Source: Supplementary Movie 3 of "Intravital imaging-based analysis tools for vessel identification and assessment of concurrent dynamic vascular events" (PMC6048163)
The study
The authors image small blood vessels in the ear skin (dermis) of living, anaesthetised adult mice by laser scanning microscopy. They inject about 0.1 µl of a test protein into the skin through a sub-micron glass capillary, and develop an image analysis tool to identify vessel types and follow their behaviour.

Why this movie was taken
To follow vessels in one field when the growth factor VEGFA is injected in the ear dermis. The mouse is probably wild-type C57BL/6 (not stated for this movie). Two tracers were given into the circulation through the tail vein: 2000 kDa FITC-dextran (green) and 70 kDa TRITC-Ficoll (red). Red blood cells are unlabelled, so they show as dark gaps in the dye; slow line-by-line scanning stretches or shrinks their images depending on flow speed and direction. Single panel, 5 s per frame, stated recording about 40 min (the file's 410 frames would make about 34 min). No clock or scale bar is visible in the first and last frames; the moment of injection is not given.

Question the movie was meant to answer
Do the vessels, the blood moving in them or the tracer distribution change after VEGFA, and if so where and when?

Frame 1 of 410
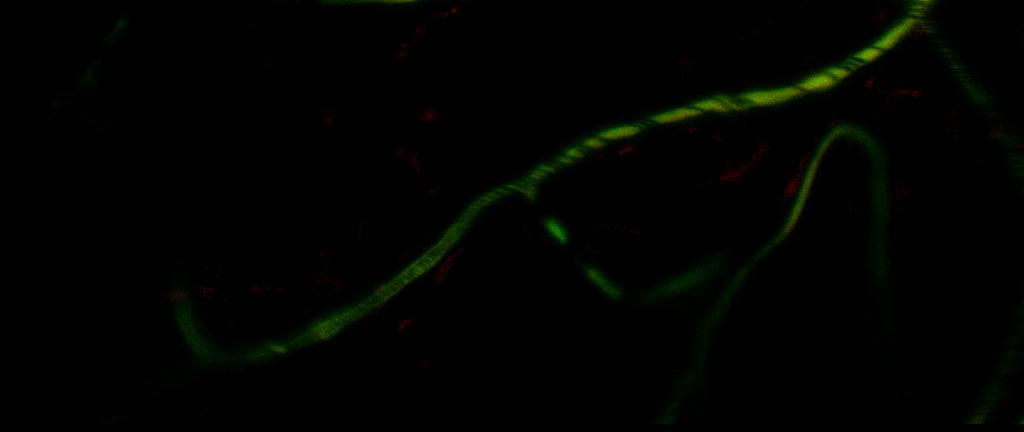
The dermal microcirculation here carries blood through a long small vessel with a side branch, near a hairpin-shaped capillary loop. Endothelial cells line such vessels, held together by VE-cadherin junctions and supported by pericytes; this wall normally lets water and small solutes through while retaining most large molecules. In other work, VEGFA acts on endothelial VEGFR2, loosening junctions, especially in venules and some capillaries, and triggering nitric oxide release that can relax nearby arterioles. The experiment asks whether VEGFA changes vessel calibre, red-cell traffic or the barrier. The 70 kDa Ficoll should escape more readily than the 2000 kDa dextran, so Ficoll spreading into the dermis would report a size-selective leak.

For now the barrier looks intact: both tracers stay in the lumen and the interstitium is dark, with no halo along the walls. The scattered Ficoll-channel patches outside vessels are already present, so they are not evidence of a VEGFA response; they may be autofluorescence or perivascular cells that have taken up tracer. The main vessel is perfused, because red cells cut its plasma into oblique dark bands upstream or downstream of the branch point, while the other stretch shows finer texture, probably reflecting different red-cell speed or direction relative to the scan. The side branch holds separated plasma segments, consistent with red cells passing in trains, though parts may leave the focal plane.

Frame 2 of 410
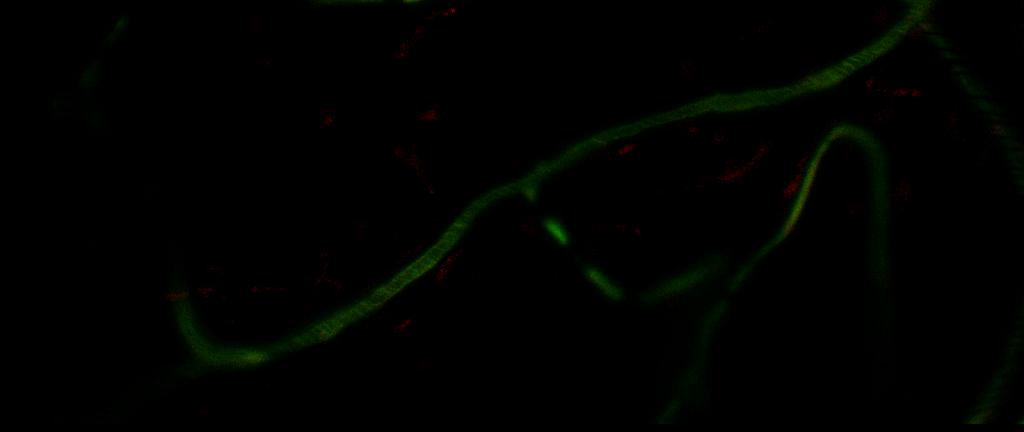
Red-cell traffic in the main vessel has changed within 5 s. Upstream or downstream of the branch point, the stretch that held long plasma gaps between oblique red-cell bands now has a dimmer, finely textured lumen like the other stretch. Red cells are probably arriving more densely packed, perhaps also faster, displacing labelled plasma: both tracers dim together there, while the nearby capillary loop keeps its signal. The vessel's outline is little changed, so the drop does not require constriction or leak. Capillary haematocrit and speed often fluctuate over seconds, so one frame pair cannot tie this to VEGFA.

The side branch behaves differently: its plasma segments sit in almost the same places. That weakens my earlier suggestion of red cells passing in trains; flow there may be stalled, with red cells holding the plasma apart, or the gaps may be fixed dips out of focus.

The interstitium stays dark and the Ficoll-channel patches unchanged, so the barrier still appears intact.

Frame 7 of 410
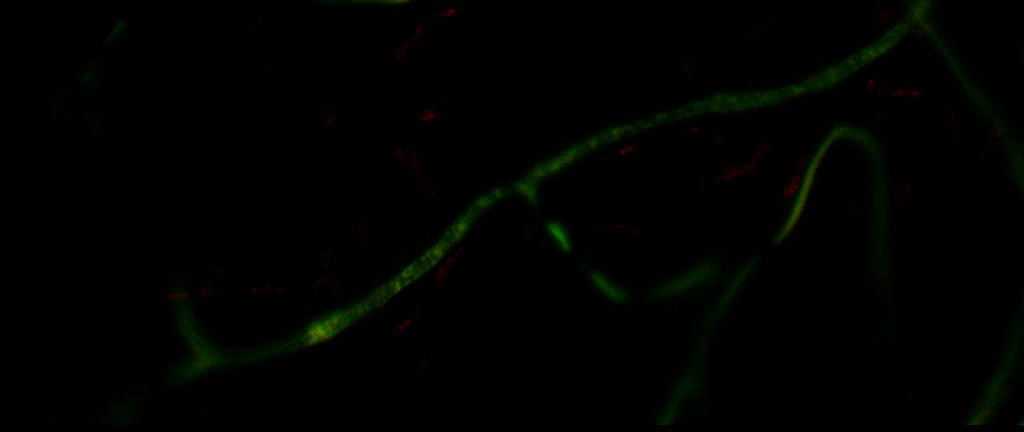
Blood is probably slowing through this connected part of the network. Over about 25 s, the side vessel meeting the main vessel at its far junction loses its oblique red-cell streaks first. The main vessel's fine streaking then breaks into coarse grains, as expected if red cells linger long enough to be imaged as separate gaps. Because both vessels share a junction, reduced driving pressure, perhaps from upstream arteriolar constriction, is a plausible cause.

The main vessel's dye column also looks slightly thinner around the branch point, through contraction or passive narrowing as pressure falls. Plasma carrying both tracers collects in its wider segment, without spreading beyond the wall. In the capillary loop, a dark gap holds nearly still over the last three frames, perhaps a lodged blood cell. The side branch's segments persist, still favouring stalled flow or fixed focal gaps.

The interstitium remains dark, so this is a change in flow, not a leak. With injection time unknown, VEGFA, mechanical disturbance or spontaneous vasomotion could explain it.

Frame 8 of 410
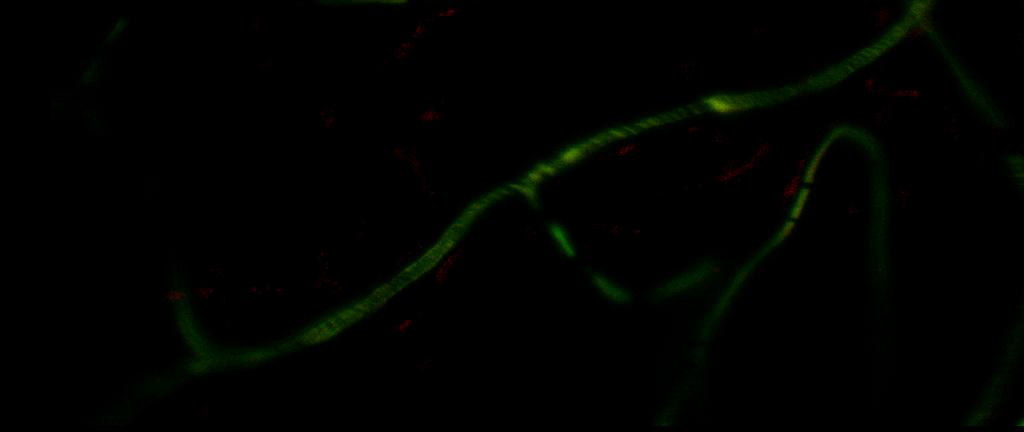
Flow has picked up again in the main vessel within 5 s, so the slowdown was brief. Red cells once more smear into regular oblique streaks on both sides of the branch point, replacing the coarse grains. The plasma that had pooled in the wider segment has dispersed among them, while new plasma pockets rich in both tracers appear at the branch point and farther along. The vessel's outline hardly differs, so driving pressure probably recovered without local dilation. A transient dip, such as vasomotion upstream, now fits better than sustained arteriolar constriction.

The capillary loop also moves cells: its persistent gap has filled with plasma and two narrow gaps lie higher in the same limb, so any lodged cell was only held up briefly.

The side branch ignores this recovery. Its brightest segment carries dextran but little Ficoll, unlike the main vessel, which hints at trapped, poorly exchanged plasma, though depth could alter the ratio. No tracer halo has formed, so there is still no sign of leak.

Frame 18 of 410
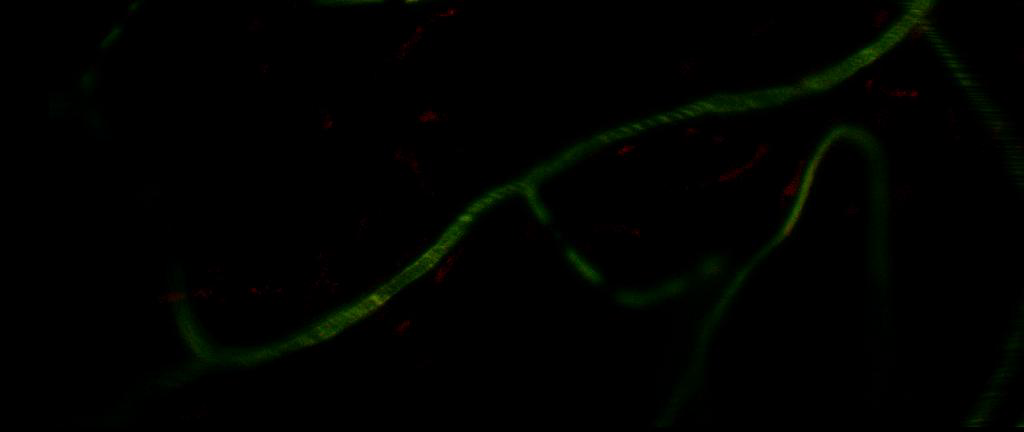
The side branch is still moving, but only at a creep: its chain of plasma segments shifts toward the branch point over about 50 s, mostly in the second half. The leading segment reaches the junction and joins the main vessel's plasma, briefly edges back, then shortens as the segments behind it move up. This corrects my reading of stalled flow or fixed focal gaps: the gaps travel with the plasma, so they are probably blood cells or clusters of them. The branch likely sits between two nearly equal pressures, so small changes in the main vessel can nudge its contents either way.

The main vessel stays perfused, with plasma pockets coming and going between frames, consistent with uneven haematocrit. The side vessel at its far junction intermittently shows fast red-cell streaks again, and the capillary loop's cell gaps have cleared, leaving a continuous plasma column. Calibre shows no lasting change and neither tracer spreads outside the vessels, so a VEGFA effect on tone or barrier is not evident.

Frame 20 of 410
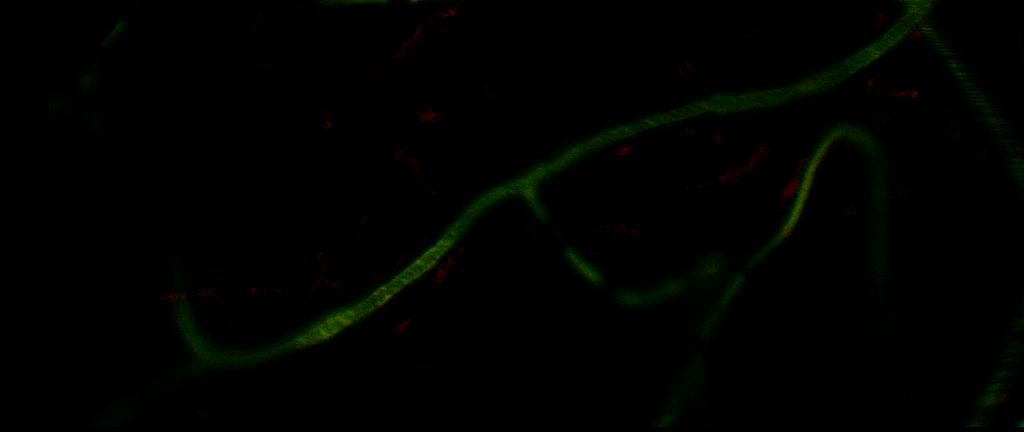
Red cells are still passing unevenly through the main vessel, with no sustained change in flow over these 10 s. The stretch between the branch point and the wider segment first loses its plasma pockets and dims. It then partly refills with plasma carrying both tracers, while a plasma-rich patch on the other side of the branch point appears and disappears. Local haematocrit probably varies this way as denser and sparser groups of red cells pass, but 5 s sampling cannot show whether these are the same plasma pockets moving along.

The side branch has paused: its plasma segments hold their places even as the main vessel's contents turn over. Its creep is therefore intermittent, which fits a nearly balanced pressure difference across it. In the capillary loop, narrow gaps break the previously continuous plasma column of one limb, probably newly arrived blood cells.

Calibre is steady and neither tracer appears in the interstitium, so there is still no visible VEGFA effect on tone or barrier.

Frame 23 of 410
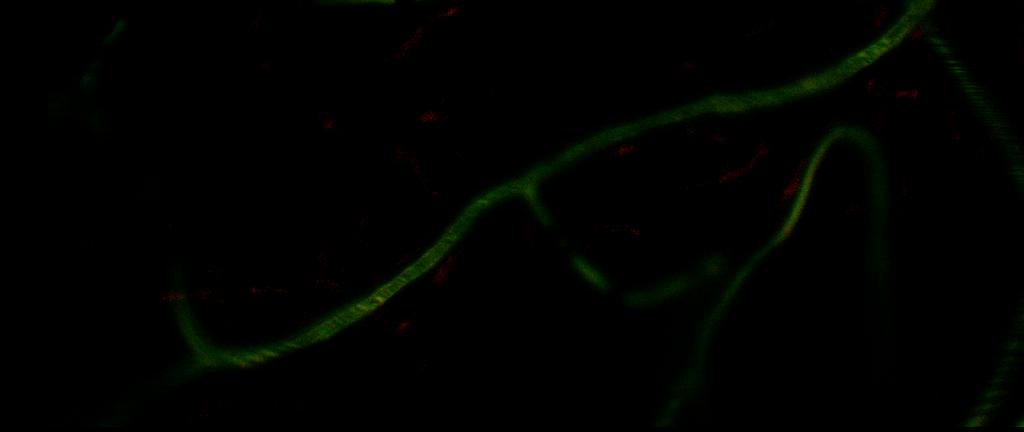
Plasma is now spread more evenly along the main vessel, probably because the dense groups of red cells that dimmed its outer stretches have given way to sparser ones. Within the first 5 s, both tracers brighten in the stretch nearest the far junction and stay brighter. At the opposite end, plasma cut by oblique red-cell streaks then extends into the bend, while the wider segment's plasma breaks up and reforms. Flow direction remains uncertain at this sampling rate.

The side branch has reversed its creep: its plasma segments and the gaps between them shift slightly away from the branch point together, while nearby Ficoll-channel patches stay put, arguing against tissue drift. A small pressure rise at its main-vessel end could do this, supporting the nearly balanced pressures proposed earlier.

In the capillary loop, gaps appear near the apex and in one limb, then clear within 5 s, so blood cells are passing rather than lodging. Calibre holds and neither tracer escapes, so there is still no visible VEGFA effect on tone or barrier.

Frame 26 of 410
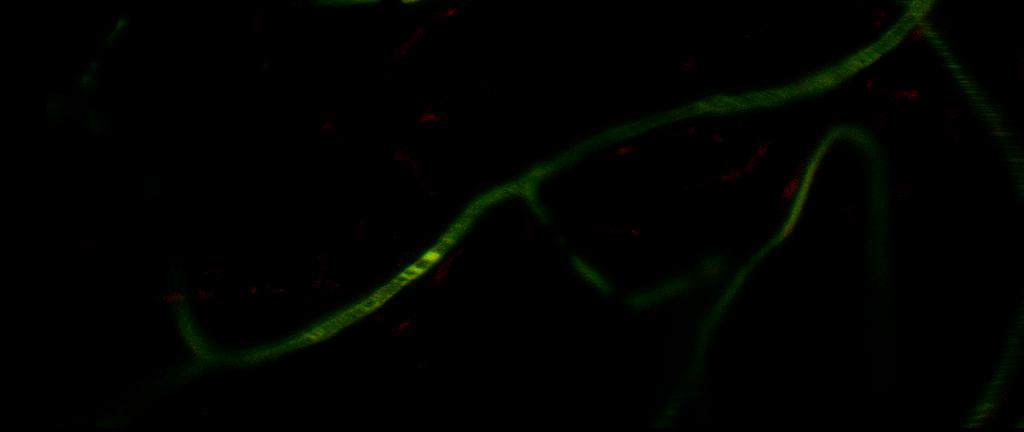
The main vessel is again carrying blood of uneven haematocrit, so the more even plasma distribution I described earlier was short-lived. A red-cell-poor stretch forms between the branch point and the wider segment: plasma there brightens modestly, fades as plasma gathers at the branch point and in the wider segment, then returns as a short, nearly cell-free plug followed by a few separate red-cell bands. Dextran and Ficoll rise together, as expected when fewer red cells displace the plasma. Meanwhile the bend dims, probably as denser groups of red cells occupy it.

The side branch is an unlikely source of this plasma, because its segments barely move. Uneven red-cell delivery from upstream is more plausible. The side vessel at the far junction briefly loses its red-cell streaks, then regains them, so flow there also fluctuates.

Calibre is unchanged, the capillary loop keeps its plasma column and no tracer halo forms, so there is still no evident VEGFA response.

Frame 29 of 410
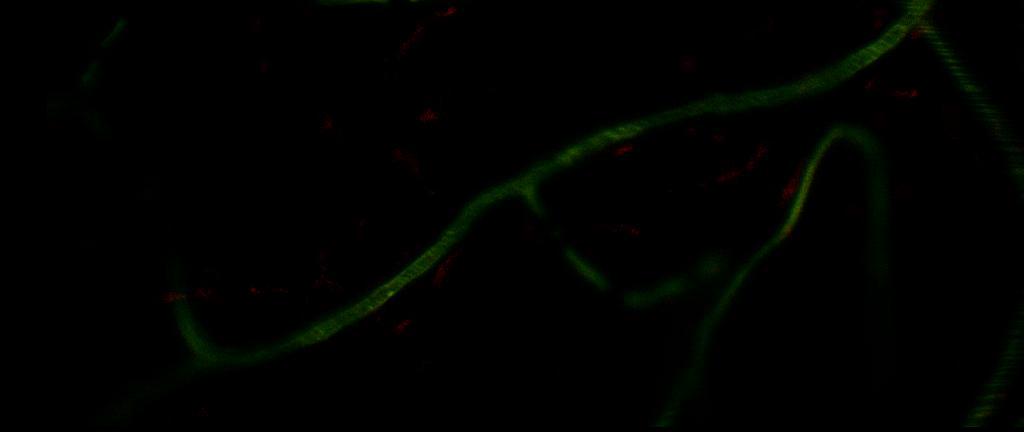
Red cells have refilled the nearly cell-free stretch of the main vessel, so the plasma plug lasted less than 5 s at that spot. It is first replaced by fine, closely spaced oblique streaks. The stretch beside the branch point then dims as more plasma shows toward the bend, before that end dims too. Dextran and Ficoll fall together without a halo, which fits red cells displacing plasma rather than tracer escaping. In the last 5 s, a new plasma-rich patch appears on the other side of the branch point, so haematocrit still varies along the vessel. It probably arrived with flow, but the sampling is too slow to show from which end.

The side branch stays almost still; its leading plasma segment edges at most slightly toward the branch point, in keeping with weak, balanced driving pressure. The capillary loop keeps a continuous plasma column. Calibre is steady and the interstitium dark, so no VEGFA effect on tone or barrier is evident yet.

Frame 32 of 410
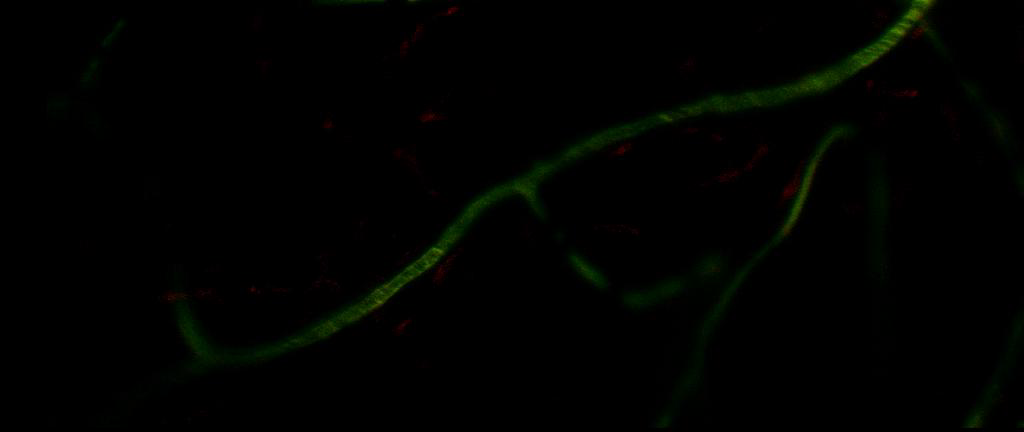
Plasma-rich gaps between groups of red cells are again passing through the main vessel. Compact pockets carrying both tracers fill the stretch between the wider segment and the bend for about two frames. They then disappear, leaving a dim lumen that is probably packed with red cells again. Similar pockets sit in successive positions, but I cannot tell whether they are the same plasma creeping along or new arrivals.

At the far junction, plasma brightens the main vessel and oblique red-cell streaks persist there, while the connected side vessel loses its streaks in the last 5 s. The main vessel's continuing flow argues against the shared pressure drop I suggested for the first slowdown, and suggests that flow or red cells are being divided differently at the junction.

In the capillary loop, a small gap crosses one limb and clears, then the plasma column breaks just past the apex, probably at one or more blood cells. The side branch barely moves. Calibre is steady and neither tracer escapes, so no VEGFA response is evident.

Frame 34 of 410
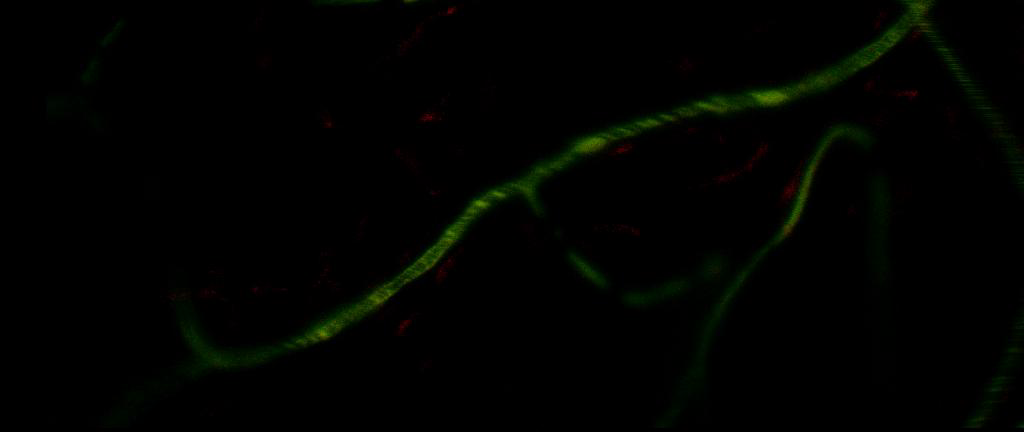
A new run of plasma-rich gaps between red cells enters the main vessel after a phase of dense packing, so haematocrit is still fluctuating. The stretch from the branch point toward the far junction first dims to fine texture, while plasma pockets sit nearer the bend. Five seconds later that stretch holds two cell-poor plugs with regular oblique red-cell bands between them, and the bend dims. Both tracers brighten together, as expected from sparser red cells; the plugs' path between frames is unresolved.

The side vessel at the far junction regains fast red-cell streaks and keeps them. A vessel segment farther along becomes streaked at the same time and is possibly its continuation, so this looks like flow resuming along its length, perhaps through a changed split at the junction.

In the capillary loop, plasma refills the break past the apex, so any blood cell there moved on. The side branch makes no net progress. Calibre shows no clear change and the interstitium has no tracer halo, so no VEGFA effect is evident.

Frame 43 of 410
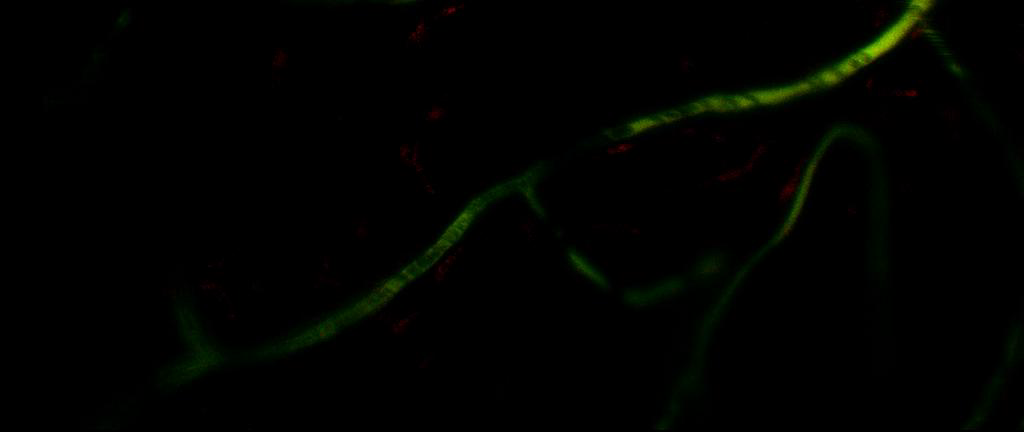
Red cells become sparse along nearly the whole main vessel for about 20 s, the longest plasma-rich spell so far, before packed cells return to part of it. Plasma first gathers around the branch point, then fills the lumen from far junction to bend, broken by only a few short red-cell gaps. Dextran and Ficoll rise together, so red cells were probably diverted upstream (plasma skimming).

The end of the spell gives the first clue to flow direction. Closely spaced cells replace the plasma from the bend side, reaching midway to the branch point in one frame and passing the branch point 5 s later, while the far-junction half stays plasma-rich. Blood therefore probably runs from the bend toward the far junction. The head of this packed column is almost dark, more likely a dense cluster of cells than local narrowing. The side vessel loses its streaks too, suggesting slower flow there.

The tissue briefly shifted in depth just before the plasma filled the vessel, blurring the bend, and the Ficoll-channel patches changed with focus. Movement or injection pressure might have disturbed flow, but the injection time is unknown. The side branch makes no net progress, and no tracer halo forms.

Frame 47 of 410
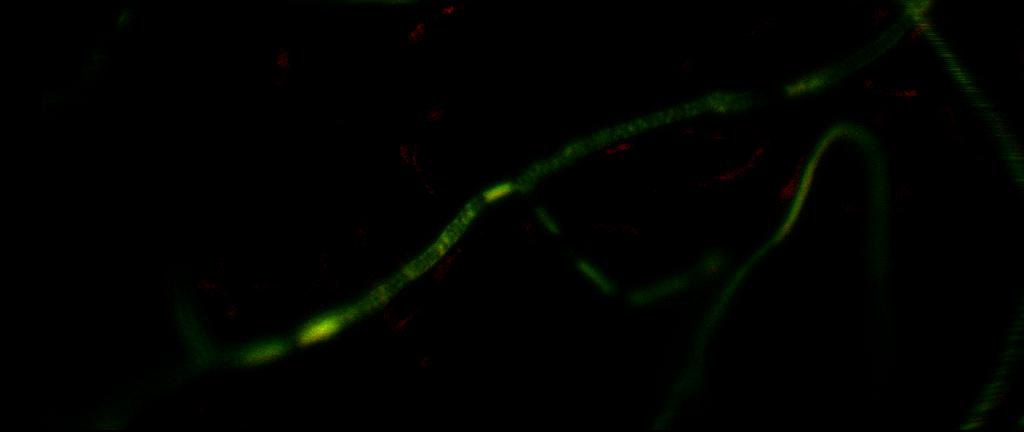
Flow in the main vessel has nearly stalled, ending the plasma-rich spell. The plasma column first clears toward the far junction: within 5 s only its tail remains there, with the dark cell cluster close behind it and finely textured, probably packed cells filling the stretch the plasma left. The dark patch beside the branch point was therefore probably mobile cells, and this supports flow from bend to far junction. Then, for about 10 s, a dark gap between a slight bulge in that far half and the far junction, with the plasma pocket beside it, holds its place. A slow red-cell cluster, a lodged leukocyte or local constriction could cause this gap; the dim lumen hides its walls.

As the main vessel slows, the side vessel at the far junction regains fast streaks, strengthening the idea that flow is redistributed there.

On the bend side, plasma pockets creep toward the branch point, pause, then give way to a plug beside it and new plasma near the bend, suggesting movement is resuming. The side branch's segments simultaneously shift away from the main vessel, consistent with pressure rising at their shared end. Neither tracer escapes, and a VEGFA cause remains unproven.

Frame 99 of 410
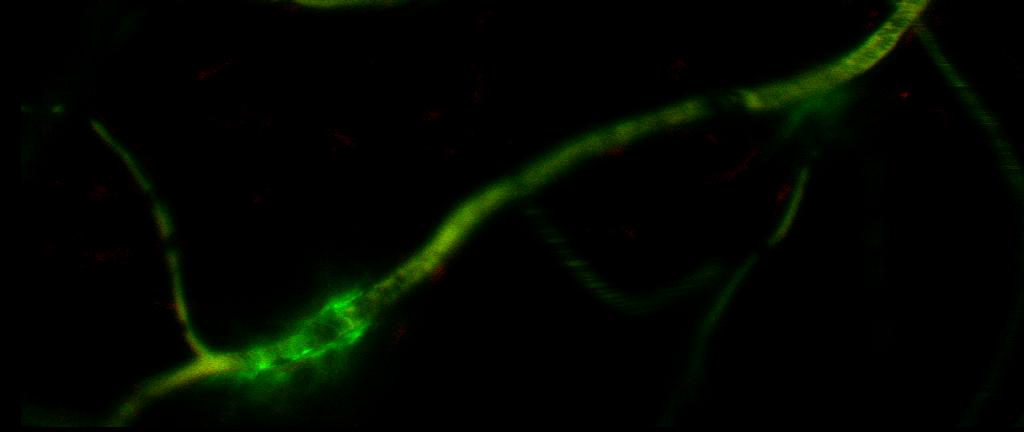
The main vessel's barrier is failing at discrete sites, the first clear leak in this movie. For about 90 s plasma and cells only creep from the bend toward the far junction. Flow then restarts and, within the same 5 s, dextran appears as a small patch on one side of the wall near the bend, beside a narrow dark gap that had stayed put. It shows on both sides about 110 s later, then as a bright meshwork around the vessel with a faint outer haze. A fainter leak opens in the far half about 215 s into the interval. Focal opening of endothelial junctions is likely; in ear dermis, VEGFA makes 2000 kDa dextran escape at discrete sites (PMC11638295). A pressure surge or injury remains possible, and injection time is unknown.

I expected Ficoll to mark leakage, but dextran dominates: it is probably held in the perivascular matrix or beneath pericytes, while smaller Ficoll may disperse too thinly to see.

The main vessel also dilates. Between branch point and far junction it widens by about a third, beginning during the creep and before the leak, while the side branch and capillary loop keep their widths. VEGF can dilate arterioles through nitric oxide (PMC9820654), so mural relaxation is plausible. Fast red-cell streaks later fill it before slower, grainier flow returns. A focus shift, perhaps from tissue swelling, then fades the loop and sharpens a thin vessel joining the bend.

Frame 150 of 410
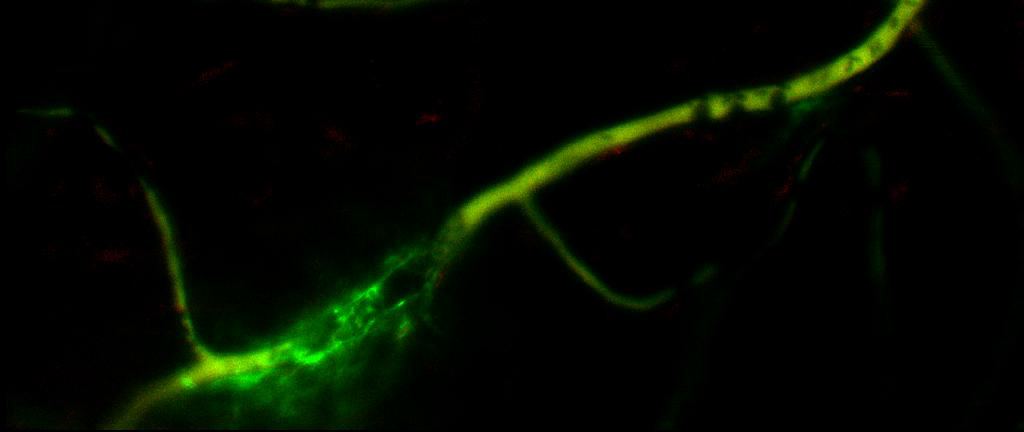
The leak becomes a long, barrier-defective segment, and blood inside it stalls while fluid drains through its wall. Dextran's perivascular meshwork nearly doubles in area within about a minute, extending from the bend toward the branch point while its haze spreads mostly to one side; growth then slows. The second leak, in the far half, fades to about half instead, so opening there may have been transient.

About 65 s into the interval, the segment stops flushing. Its contents then creep inward from both ends, quickly at first and then more slowly: plasma columns from the bend and from the branch-point side converge, while the lumen between them loses almost all Ficoll signal and ends in a dark oval. Fluid entering from both ends has to leave in between, so filtration through the open wall is probably packing the remaining red cells into a plug. The same inward drift of red cells is used to measure filtration in occluded capillaries (PMC4425974). Swelling or a wall-attached leukocyte could add to the block. The plasma-rich main vessel ends at a sharp edge there.

The side branch changes from streaked to coarse-grained, then fills with continuous plasma, suggesting slower, red-cell-poor flow. VEGFA remains a plausible but unproven trigger.

